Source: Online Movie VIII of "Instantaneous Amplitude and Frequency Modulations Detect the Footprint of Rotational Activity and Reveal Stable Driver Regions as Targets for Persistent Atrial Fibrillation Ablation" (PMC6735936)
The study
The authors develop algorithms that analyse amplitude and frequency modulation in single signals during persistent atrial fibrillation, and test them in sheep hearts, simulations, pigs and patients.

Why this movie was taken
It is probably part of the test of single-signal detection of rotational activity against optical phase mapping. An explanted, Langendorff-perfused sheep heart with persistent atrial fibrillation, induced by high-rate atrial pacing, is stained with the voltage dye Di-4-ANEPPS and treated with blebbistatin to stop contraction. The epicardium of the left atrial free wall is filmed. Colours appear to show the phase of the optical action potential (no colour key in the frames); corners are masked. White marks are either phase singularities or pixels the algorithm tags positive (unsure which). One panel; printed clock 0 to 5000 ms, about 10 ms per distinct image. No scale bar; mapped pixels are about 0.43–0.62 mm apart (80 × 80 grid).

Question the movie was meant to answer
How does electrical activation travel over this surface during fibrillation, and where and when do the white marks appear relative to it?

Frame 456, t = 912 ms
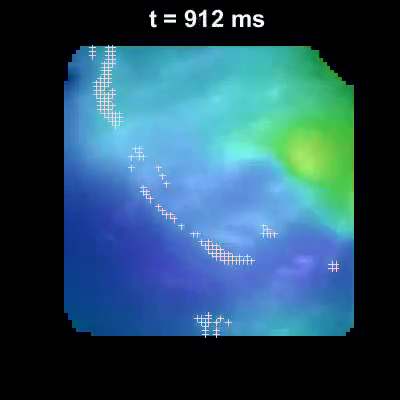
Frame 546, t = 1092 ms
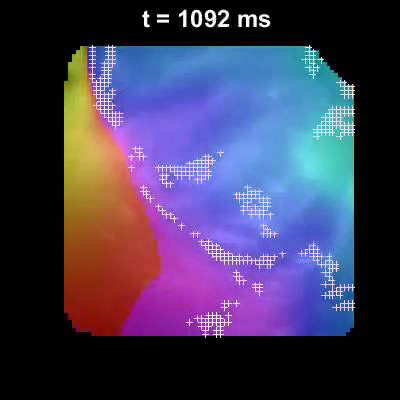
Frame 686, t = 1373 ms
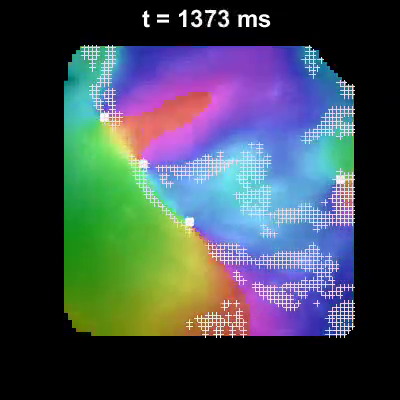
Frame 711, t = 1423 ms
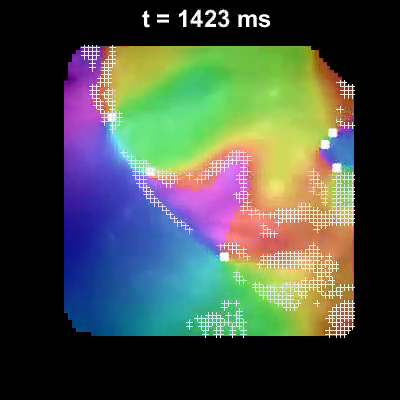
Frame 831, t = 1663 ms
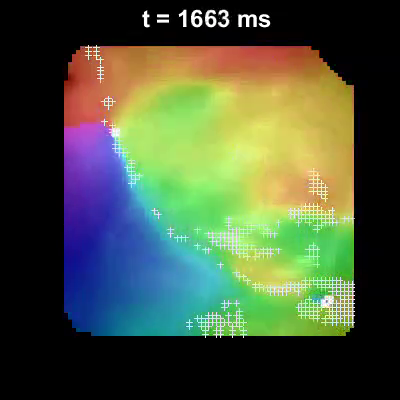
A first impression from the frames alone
A compact oval compartment keeps its own slower pace throughout the recording and drops beats in a Wenckebach-like way. Seen: tissue in nearly the same oval area lags at 852-1002, 2285-2575, 3136-3427 and 4138-4569 ms, whichever broken or orderly pattern surrounds it. By the notes it cycles near 145-190 ms while left tissue cycles at 105-140 ms, its lag grows over beats, and it then loses a beat around 1543, 2645, 3858 and 4669 ms. Knowledge: progressive delay followed by a dropped beat is the hallmark of decremental conduction into tissue with longer recovery. Inference: the fixed place suggests a structural compartment (thicker wall, fibrosis or a long action potential) that seeds many of the singularities on its rim. This compartment, and not a rotor, may be the organising feature of the field.

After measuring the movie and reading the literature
Slow atrial area loses beats across a line
In one five-second film of a fibrillating sheep left atrium, the right-hand area beats more slowly than the left, and six left-hand waves die on the same diagonal strip between them; a fixed oval pocket with its own dropped-beat rhythm is not supported.

Three tests this claim needs could not be made: raw upstrokes and amplitudes are not in the film, recovery time and tissue structure were not measured, and a simulated pair of slipping clocks was not run. Everything below rests on colour-coded phase from one five-second film of one heart.

The slow rate is real. The left region fires 39 times, tissue just inside a diagonal line and the pocket 33 each, and the far right 31. The fixed oval is not supported. Slow tissue fills the centre-right with a shifting outline, and an isolated slow oval stands out in only one of five one-second windows. Three of four claimed skips lie near a long pocket interval; near the fourth the pocket beats fast. Pocket timing does not depend on the left (p = 0.49) and waves enter from varied directions. In the oval's favour, the pocket drops a beat by itself near 4.57 s, and singularities are denser on its hand-drawn rim, 0.77 against 0.38 per cell.

The clearest losses are at the diagonal. Six of 39 left waves stop there on all four tracks, and signed delay climbs before all six. That looks like Wenckebach, but three measurements count against it. Two or more rising left-led beats precede only four of six stops on one track. Delay steps tend to grow, where textbook Wenckebach steps shrink. After a stop the inner side leads by 16 to 36 ms on average, so it is being driven from elsewhere. Evidence for coupling is a border dependence on left phase (p = 0.036, one of eight pairs, not surviving correction), more short lags than expected, and a 1:1 stretch at 4.0-4.6 s.

I therefore rate intermittent block at the boundary at about 50% and weakly coupled slip at about 37%. The first reader's structural compartment gets about 8%. No cause is tested.

One of four other films (sheep 3) shows repeated ramps with lost beats, two show single episodes, and one is nearly 1:1 on a single track each. Whether the line is fixed in this heart is not testable.

The paper's Online Fig. XVII B plots singularity and algorithm maps of this film, showing the quiet lower left and the diagonal strip, but no rates or delays. The nearest paper opened, PMC3465829, already describes frequency domains and failed 1:1 conduction in fibrillating atria. What remains new is a single beat-by-beat example.

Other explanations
1. Two weakly coupled areas of different rate slipping past each other, the inner one driven from other edges; about 37%. For: any rate difference gives ramping lag; pocket and far-right intervals do not depend on left phase (p = 0.49, 0.81); varied entry directions; inner side leads after stops. Against: dwelling at short lag, the 1:1 stretch, uncorrected border phase dependence.
2. Fixed oval compartment with its own recovery, as first proposed; about 8%. For: isolated slow oval at 4-5 s; pocket misses a beat against the border near 4.57 s, so it does drop at least once by itself; more singularities on the nominal rim. The equal totals (33 and 33) at border and pocket do not show they share the same beats: their lags behind the left diverge by up to about 2 cycles. Against: outline and lag peak move; bursts of 96-124 ms intervals; no left-phase dependence.
3. Optical smoothing, depth averaging or phase artefact producing the apparent slowing; about 5% for the whole effect. Against: count differences of 6-8 over broad areas. It could well distort fine delays.

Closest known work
PMC3465829 (opened) is nearest: a review stating that atrial tissue unable to follow a fast source 1:1 shows wave breakdown, complex block and well-demarcated frequency domains, citing Berenfeld 2002 in sheep right atrium. Same: sheep, domains, loss of 1:1. Left as new: only a beat-by-beat example on the left atrial free wall in persistent AF, one film.
PMC6319787 (opened): simulated fibrosis anchoring of ventricular rotors; cites work on 'dynamical Wenckebach block' (Vandersickel 2016), which I did NOT open (wrong id). Different tissue and question.
PMC6735936 (source, opened by passages).
Not opened: Berenfeld 2002; Zaitsev 2000 (from memory, Wenckebach-like ratios at domain boundaries in sheep ventricle); Filgueiras-Rama 2012 on frequency gradients in this sheep model (not found).

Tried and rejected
White-square detection by brightness found 14 objects; replaced by phase winding. Gradient correlations near 0.8 were inflated by masked corners; redone. Direction-versus-lag shift p values discounted: lags near zero wrap and a near-line control site behaves alike. Within-run permutation p = 0.0000 discounted: any steady slip gives it. Back-traces to the pocket often ended inside the field. Not done: slip surrogate, null for the oval rim, crosses against lost waves, more than one track per other film.

